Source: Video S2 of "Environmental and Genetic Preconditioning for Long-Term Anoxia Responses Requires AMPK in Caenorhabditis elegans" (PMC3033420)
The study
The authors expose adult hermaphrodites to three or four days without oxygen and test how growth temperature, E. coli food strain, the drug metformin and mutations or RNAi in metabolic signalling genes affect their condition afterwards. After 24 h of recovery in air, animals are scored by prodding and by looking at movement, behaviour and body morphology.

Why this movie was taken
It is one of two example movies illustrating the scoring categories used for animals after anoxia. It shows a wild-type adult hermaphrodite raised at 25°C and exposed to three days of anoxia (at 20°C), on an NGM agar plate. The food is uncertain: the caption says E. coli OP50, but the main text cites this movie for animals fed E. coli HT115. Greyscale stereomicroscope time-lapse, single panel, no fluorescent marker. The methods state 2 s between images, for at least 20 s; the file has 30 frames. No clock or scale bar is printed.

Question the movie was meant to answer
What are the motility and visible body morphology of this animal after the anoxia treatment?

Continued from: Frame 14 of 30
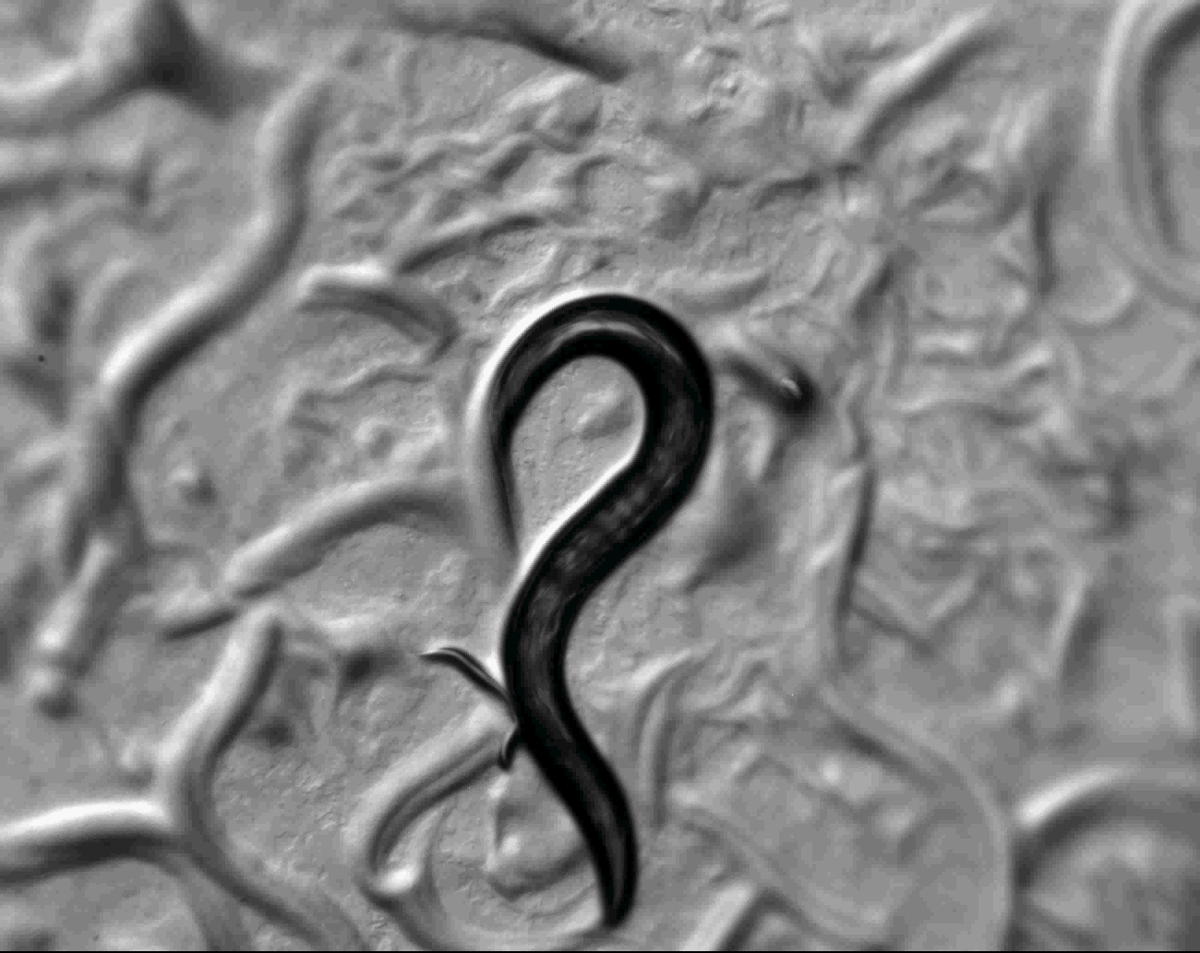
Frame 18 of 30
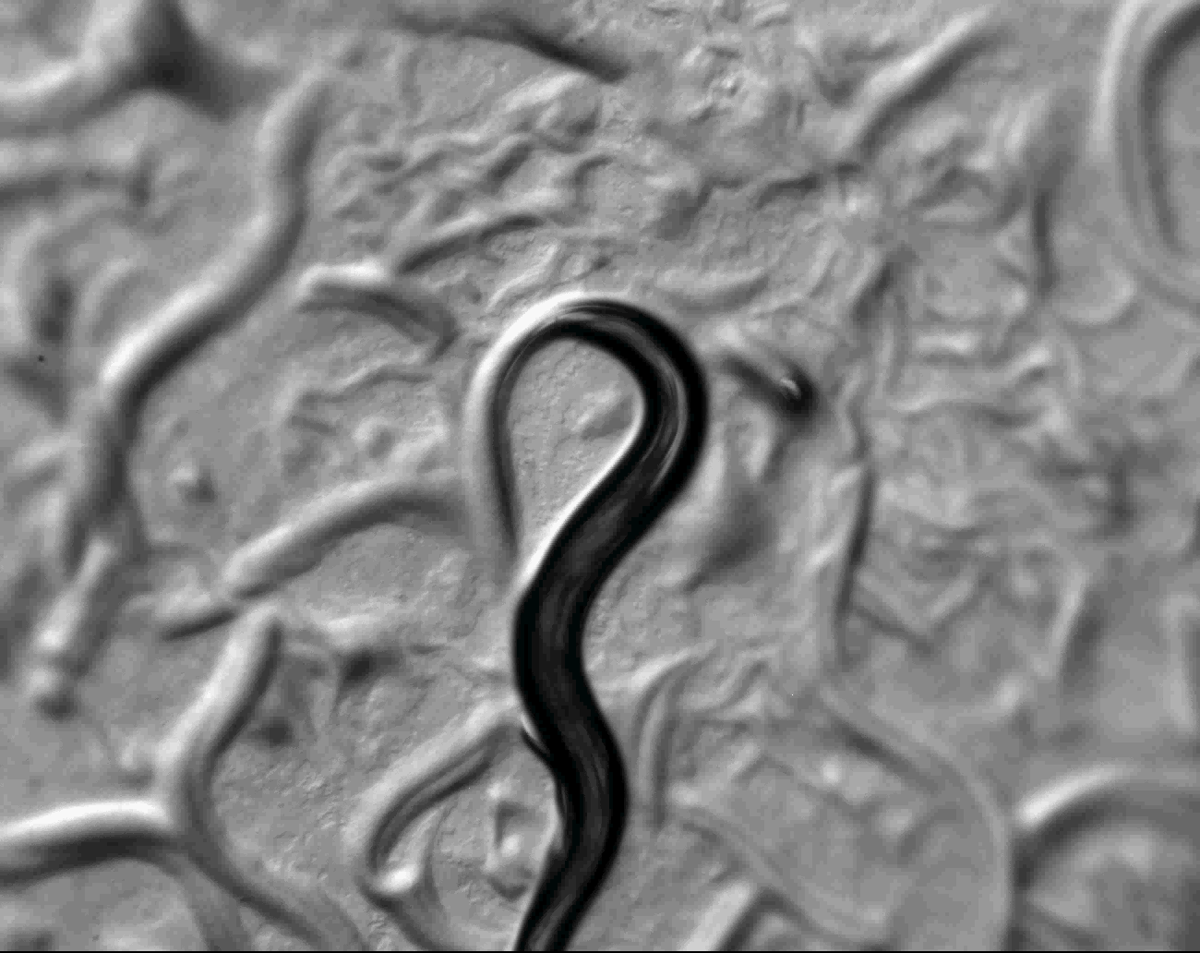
The adult steers again, then crawls forward, and its trunk follows the path set by its head. At first the head reaches out and then curls sharply to one side while the tail taper moves less than half a body width, so head and neck muscle can act while forward drive to the trunk is low. Over the last nominal 4 s the head runs out of view and the tail taper is drawn up over the crest of the loop by roughly one to one and a half body widths.

The neck curl now sits farther back, as a bend in the anterior trunk opposite to the one behind it. The adult therefore carries alternating bends again. This is probably B-type motor neurons and stretch feedback passing each bend backward, as known in healthy worms.

A low shoulder on the mid-body flank slides forward with the trunk. Its mid-length position suggests the vulva, although no opening is resolved. It lies on the flank that faced the inside of the earlier loop; if it is the vulva, that turn was ventral, as omega turns usually are (PMC3614513).

The pale mid-body texture shows during the slow phase and smears into streaks once the worm moves; its identity remains open. The larva slips largely out of sight against or beneath the adult.

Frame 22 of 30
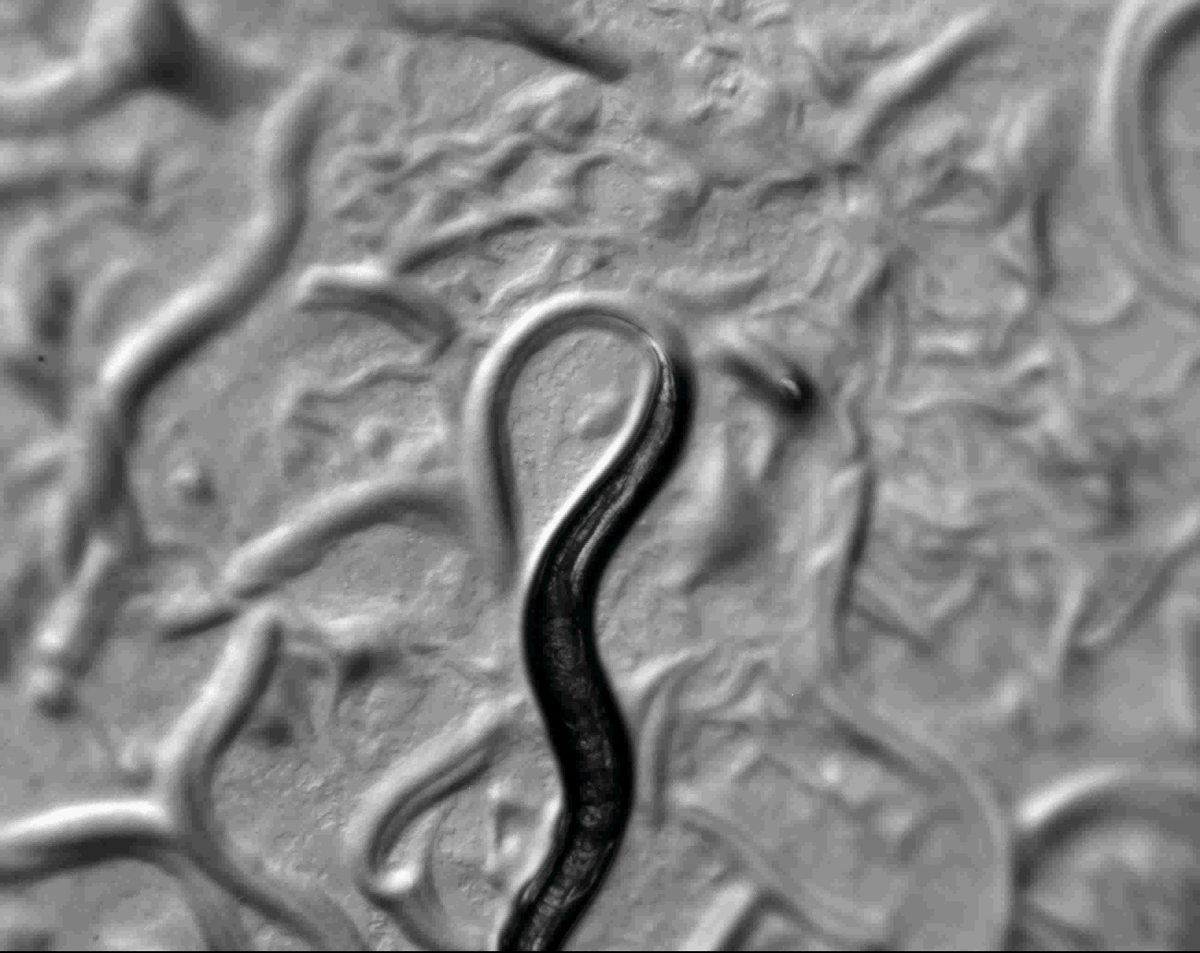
The adult makes another short run forward and then stops, so forward drive still comes in bouts. Over the first nominal 4 s the tapering hind body slides over the crest and down the near arm of the loop by roughly one and a half body widths. For the next 4 s it barely shifts, creeping forward and then back by less than a fifth of a body width. The bends hold their places during the halt, as expected if muscle tone and groove friction keep the posture while the wave is not advancing. The head is out of view, so I cannot tell whether it is steering again.

Stillness sharpens the interior: granular texture and a row of pale bodies show in the trunk, probably gut and reproductive contents, though damage remains possible. The pale lengthwise line in the hind body also persists at rest, so it is probably anatomy, perhaps a boundary between gut and body wall. The outline stays smooth. The larva slips forward along the adult and probably stays pressed against its flank, with no obvious response from the adult.

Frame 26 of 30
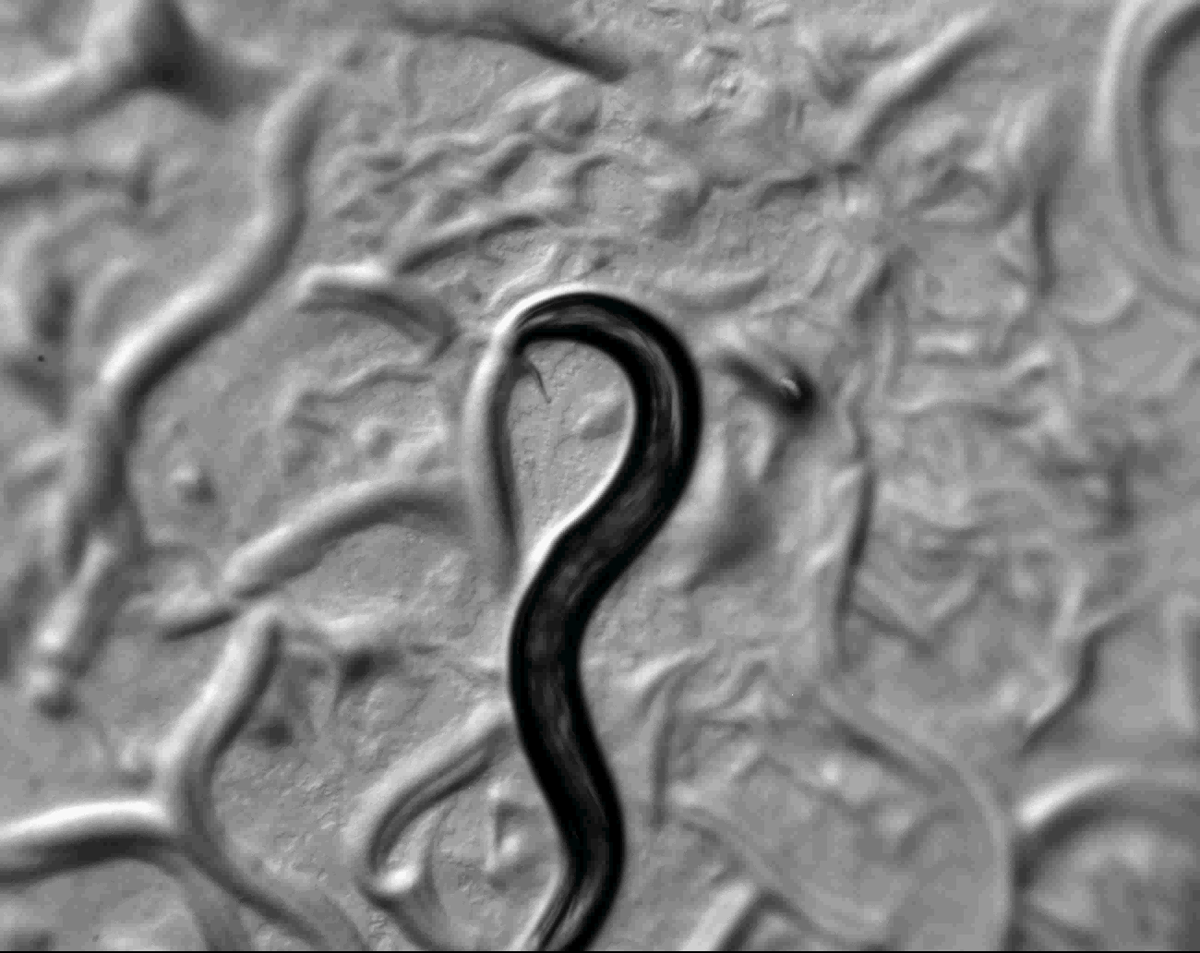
The adult holds still for about 2 s and then reverses, so it can still switch its crawling direction after the earlier turn. The slip back is small at first, then speeds up over the last nominal 4 s, carrying the hind body back over the crest by at least two body widths. The slender tail tip now leads, bending out of the old groove into the loop, so this is backing without the head–tail doubt of the first reversal.

The trunk re-enters the loop almost along its own track, and wider mid-body replaces the tapering part. Command interneurons have probably moved drive from B-type to A-type motor neurons, sending bends from tail toward head, as known in healthy worms. The head is out of view, so the trigger is unknown.

The pale lengthwise line travels with the hind body, which supports anatomy, while the granular mid-body texture blurs with speed. The trunk outline stays smooth.

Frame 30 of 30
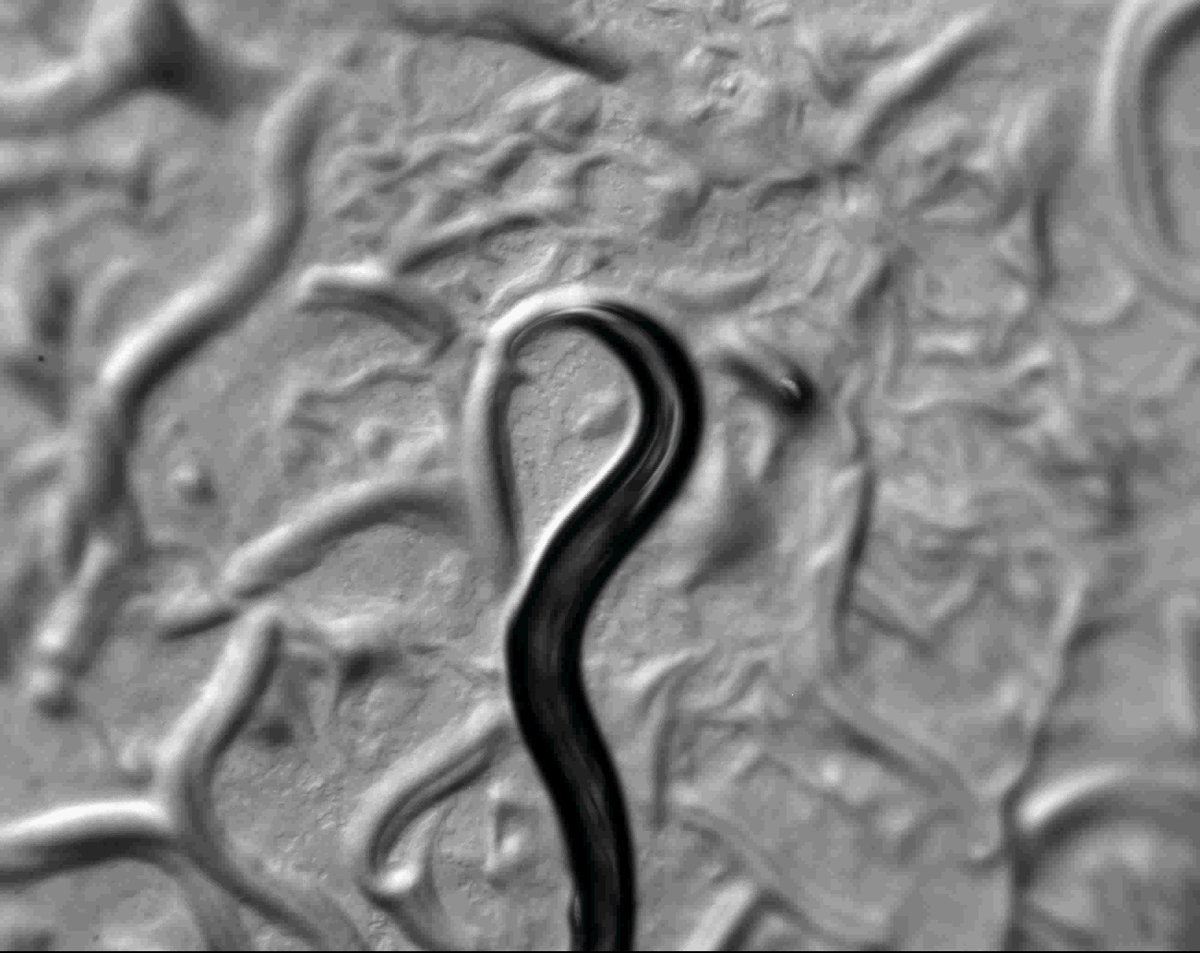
The adult ends its reversal and crawls forward again, so it can move command back from the backing circuit to the forward one. For about 2 s the tail stays put while the visible front of the trunk straightens, probably as a new bend starts toward the head. The body then advances by about half a body width, halts for about 2 s, and advances by roughly another half. The tail tip is drawn back out of the loop and the hind body slides over the crest. B-type motor neurons have probably regained dominance, in bouts.

During the halt, rounded bodies with inner detail show mid-body. Their shape and position favour embryos or oocytes, but damage is not excluded.

Over the movie, this worm crawls both ways, steers and turns tightly without visible paralysis or kinking. That fits preserved neuromuscular function and a mostly intact body form after anoxia, though internal tissue health and its response to prodding remain untested here.

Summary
A crawling worm turns ATP into thrust: motor neurons alternately contract dorsal and ventral muscle against a pressurised body, and the agar groove resists sideways slip. Nominal times assume 2 s per frame. The adult crawled forward at first (0–4 s), then backed up by about two body widths, with the bends nearly fixed on the agar as the trunk slid through them (to 10 s). It then drew its head alongside its own trunk in an omega-like turn (about 10–14 s) and crawled out past its tail (to 18 s). From 18 to 34 s it paused, swung its head and crawled on, its trunk following the neck bend. It advanced and halted (34–42 s), reversed tail-first (about 44–50 s), then moved forward again in two surges of about half a body width (to 58 s). Command interneurons probably switched drive between B-type forward and A-type backward motor neurons, as known in healthy worms. No neural activity was recorded.

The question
The movie answers the motility question clearly for this animal, and morphology partly. The worm moves spontaneously in both directions, bends along its whole visible length and turns tightly without visible paralysis (frames 3–10, 22–30). Its outline stays smooth and full, without kinks or collapse (frames 1, 6, 10, 30). This fits a largely unimpaired animal. In the companion movie, an animal scored as impaired stays almost still for about 40 s before crawling slowly: its outline typically changes by about 1% of its area per frame interval, against about 20% here. In another study of adults kept without oxygen at 20°C, fewer than 10% survived 72 h (PMC3873275), but rearing conditions may differ. Internal condition is unresolved: the mid-body texture in frames 14 and 22 could be normal gut and embryos, or damage. The head leaves view after about frame 16. One worm, with no unexposed control, scale or prod test, cannot show normal speed or how common this outcome is.

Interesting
1. *Movement in bouts.* Runs alternate with halts, sometimes while the head still swings (frames 10–22). This could be ordinary behaviour on food, or limited energy or motor drive after anoxia. The pattern is clear, its cause uncertain. Tracking exposed and unexposed siblings on the same food, with calcium imaging of command interneurons, would test this.

2. *A probably ventral omega turn.* A low shoulder near mid-body travels with the trunk (frames 17–19, 25–30) and may be the vulva; it lies on the flank that was inside the loop. The turn followed a reversal of only about a fifth of a body length, whereas after touch, short reversals usually end in shallow turns (PMC3614513). Higher magnification and counts of reversal length and turn angle with and without anoxia would test both points.

3. *Rounded bodies in the mid-body.* Those seen during halts (frames 22 and 28–29) are probably embryos or oocytes, but cavities are possible (moderate confidence). Embryos could mean that reproduction survived, or that laying is delayed. DIC imaging, a histone–GFP marker, egg-laying counts and hatch rates would distinguish these.

4. *A crawling larva.* It moves well, reaches the adult at about frame 8 and then slides along and probably stays against its flank without obvious withdrawal (to about frame 24). It may have survived anoxia as an embryo or larva, or hatched afterwards; its origin is unknown. Isolating adults and timing laying and hatching would settle this; scoring adult responses to staged contacts would test touch sensitivity.

